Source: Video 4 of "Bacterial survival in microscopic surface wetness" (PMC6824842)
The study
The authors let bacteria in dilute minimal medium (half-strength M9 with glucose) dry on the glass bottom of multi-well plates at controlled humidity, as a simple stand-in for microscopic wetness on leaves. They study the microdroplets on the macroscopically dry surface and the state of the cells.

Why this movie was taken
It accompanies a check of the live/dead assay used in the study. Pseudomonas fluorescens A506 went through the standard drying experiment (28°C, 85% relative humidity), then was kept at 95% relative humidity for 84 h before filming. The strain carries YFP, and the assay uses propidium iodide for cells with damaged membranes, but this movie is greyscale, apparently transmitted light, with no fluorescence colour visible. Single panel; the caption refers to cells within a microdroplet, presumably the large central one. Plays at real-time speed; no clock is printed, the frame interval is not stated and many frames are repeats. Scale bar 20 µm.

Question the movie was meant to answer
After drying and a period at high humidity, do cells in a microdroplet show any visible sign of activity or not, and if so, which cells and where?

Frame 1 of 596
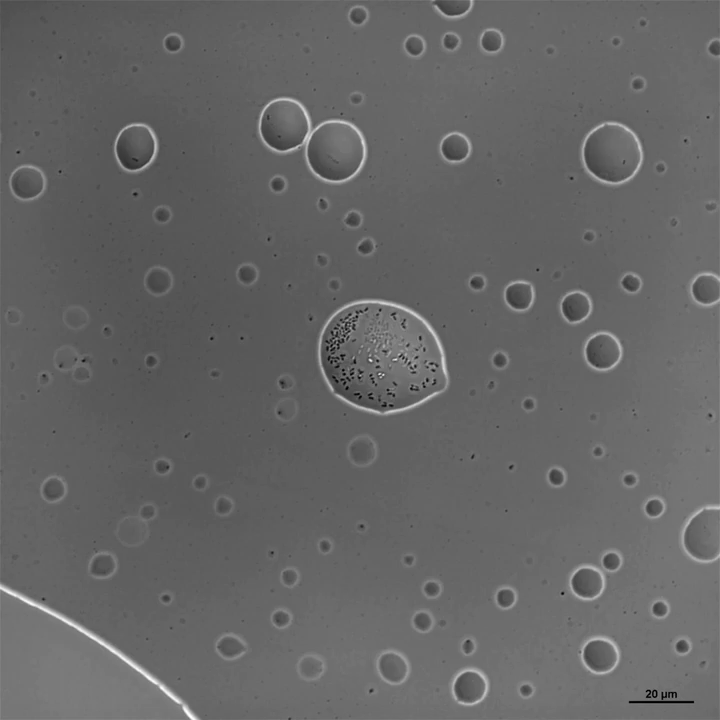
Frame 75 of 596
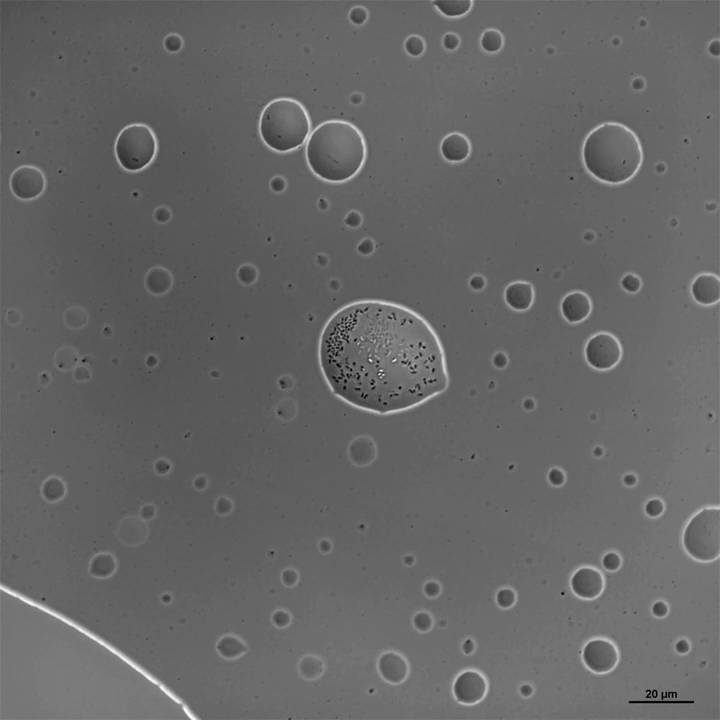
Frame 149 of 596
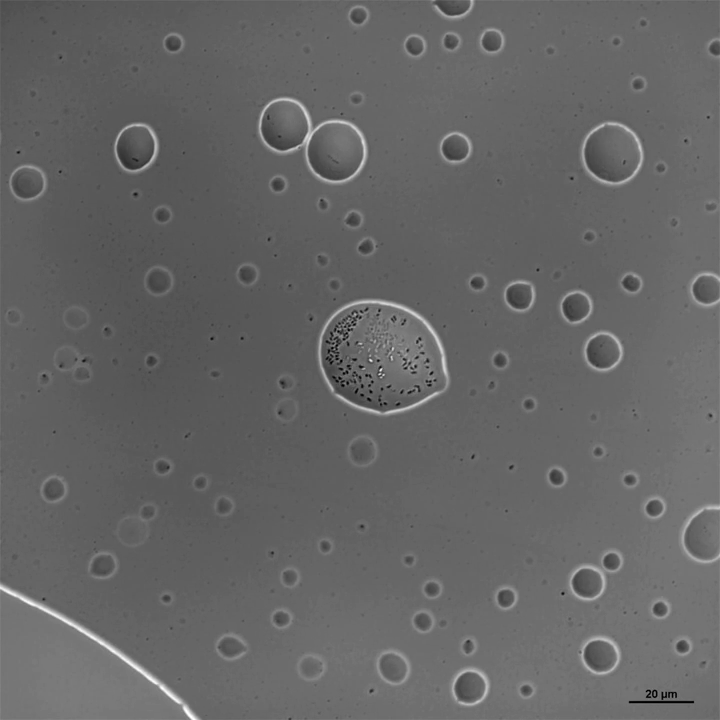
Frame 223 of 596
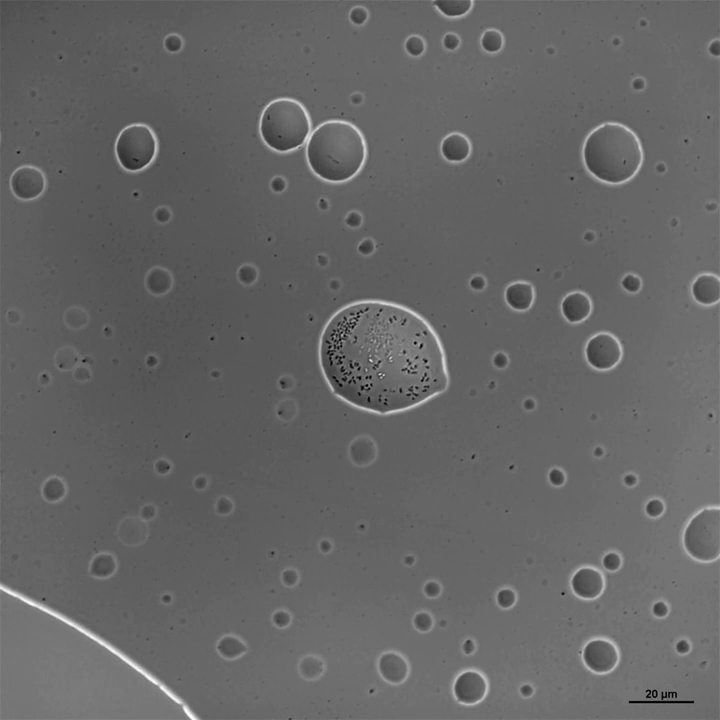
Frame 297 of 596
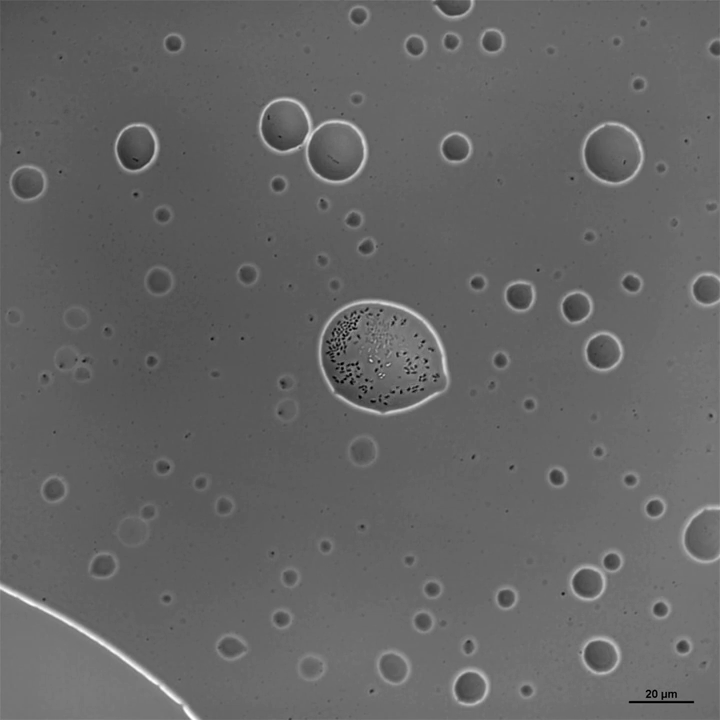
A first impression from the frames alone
Swimming, jostling and fixed Pseudomonas fluorescens cells share one droplet after drying. Seen: a few rods at a time make directed runs of 5 to over 20 µm, many rods only jostle, and others (four bright central cells, several dark rods at the lower bend) stay fixed. All share the same liquid, with no trend over the movie. Directed runs past stationary neighbours exclude diffusion, flow and stage drift, so the swimmers are energised. Inference: the mixture may reflect uneven recovery or injury, shed or unpowered flagella, attachment, or cells switching between swimming and rest. The unusual point is the coexistence of these states within about 40 µm, where the mean environment should be similar.

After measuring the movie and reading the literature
Few bacteria swim, others drift or stick
In a tiny droplet left after drying, about one bacterium in forty is swimming at any moment while the others drift like loose particles or sit still, and a few loose cells were seen to set off or stop.

What cannot be tested comes first: the movie has no viability or flagellar stain and no never-dried control, so why cells differ, and whether drying matters, stays open.

The three behaviours are real. After removing repeats (284 distinct frames) and a sub-pixel drift, tracking found 25 straight runs over 4 um, the longest 19 um, in both directions along the rim and across the centre past unmoving neighbours. These cells swim. On average 3.3 of 129 tracked cells do so at once, with no trend. Simulated diffusion at the median rate gives no runs; with the full measured spread of rates it gives 0.28% of points against 2.57% observed, so a tenth of the flagged movement may be diffusion.

Of 208 long tracks, 163 jostle, with displacement growing as passive diffusion predicts (slope about 1 at short lags), and 45 are flat at the measurement floor. Fixed cells form a central plaque and small clusters, and the plaque is undercounted. The line between fixed and jostling is arbitrary, and the bright cells fade through focus drift.

Some loose cells change state. Nine of 163 loose tracks contain a run and none of 45 fixed tracks does. Of 11 testable starts, 8 left an empty site, against 18% by chance; of 7 testable stops, 6 filled an empty one, against 17%. Three starts failed and one was a tracking swap. Three departures came from about one corner pocket, so a few 'resting' cells may be held swimmers (inference).

Video 5 shows the same mixture and 2.7% runners, though more of its cells are still. Videos 1 and 2 are not usable controls.

The first reader's list of causes is only partly supported: switching is seen in a few cells and attachment is inferred from clustering, while injury and flagellar loss are untested. Death is a stronger candidate than the reader allowed. The paper's Fig 3 shows few survivors in P. fluorescens droplets near this size at 24 h, and Fig 3 supp 1B shows red-orange cores among dispersed green cells after recovery. Coexistence is not unusual: clonal P. aeruginosa also holds motile and amotile cells in uniform medium (PMC3861689).

The paper already says that some live cells swim while red cells show no activity, in text and both captions. What remains is a count, a diffusion test and a few start and stop events from one droplet: useful, but an ordinary and reported mixture.

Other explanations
1. Most non-swimmers are dead. For: Figs 3A, 3E and 3 supp 1; diffusion needs no life. Against: 84 h of recovery allows regrowth; no stain here. 45%.
2. Living but injured or without working flagella after drying. No test possible here. 25% as a main cause.
3. Nearly all loose cells swim in turn. For: the starts and stops. Against: only 9 of 163 loose long tracks ran in view, and the clip is short; fast swimmers are also lost sooner by the tracker, which lowers that count. 15%. That some loose cells switch: 90%.
4. Swimmers held at the rim. For: three departures (189, 1162, 1125) from about one corner site. Against: diffusive MSD of the majority. 50% for a few cells, 10% for most.
5. Drift, flow or tracker error. Against: checks. For: one false onset (1281), 3 of 11 onsets fail the site test, up to a tenth of flagged points may be diffusion. Under 2% for the long runs.
6. c-di-GMP or flagellar inheritance, as in PMC3861689. Untested. 20% as a contributor.

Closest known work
PMC6824842 (opened), the source: same movie, states that some cells swim and red cells are inactive; no tracking. This is the nearest. Left as new: only the counts, the diffusive class and a few start/stop events.
PMC3861689 (opened at passages): motile and amotile cells in one clonal P. aeruginosa culture in uniform medium, tied to c-di-GMP; no drying.
PMC3909247 (opened at passages): P. aeruginosa swimming patterns with reversals and Brownian contribution; no drying.
PMC13188907 (abstract only): P. aeruginosa pauses and resumes in soft agar.
PMC9069135 (abstract only): Bacillus, immobilised, Brownian and motile cells together.
PMC8076497 (opened at passages): motility in microscopic wetness raised as a hypothesis.
PMC13712868 (opened at passages): uneven growth recovery of P. synxantha after water stress; no motility measure in those passages.
PMC9723546 and PMC6824863 (searched inside): no mention of motility.

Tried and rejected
First crop cut off the droplet top; redone. Automatic ring mask failed; polygon used. All 14 onsets as real: rejected, 3 of 11 testable ones fail and 1281 is a swap. Zero false runs: rejected, the spread-of-D null gives 0.28%. 'Bright cells' as a class: rejected, focus. Videos 1-2 as control: rejected. Speeds in um/s: not claimed, frame rate unknown.

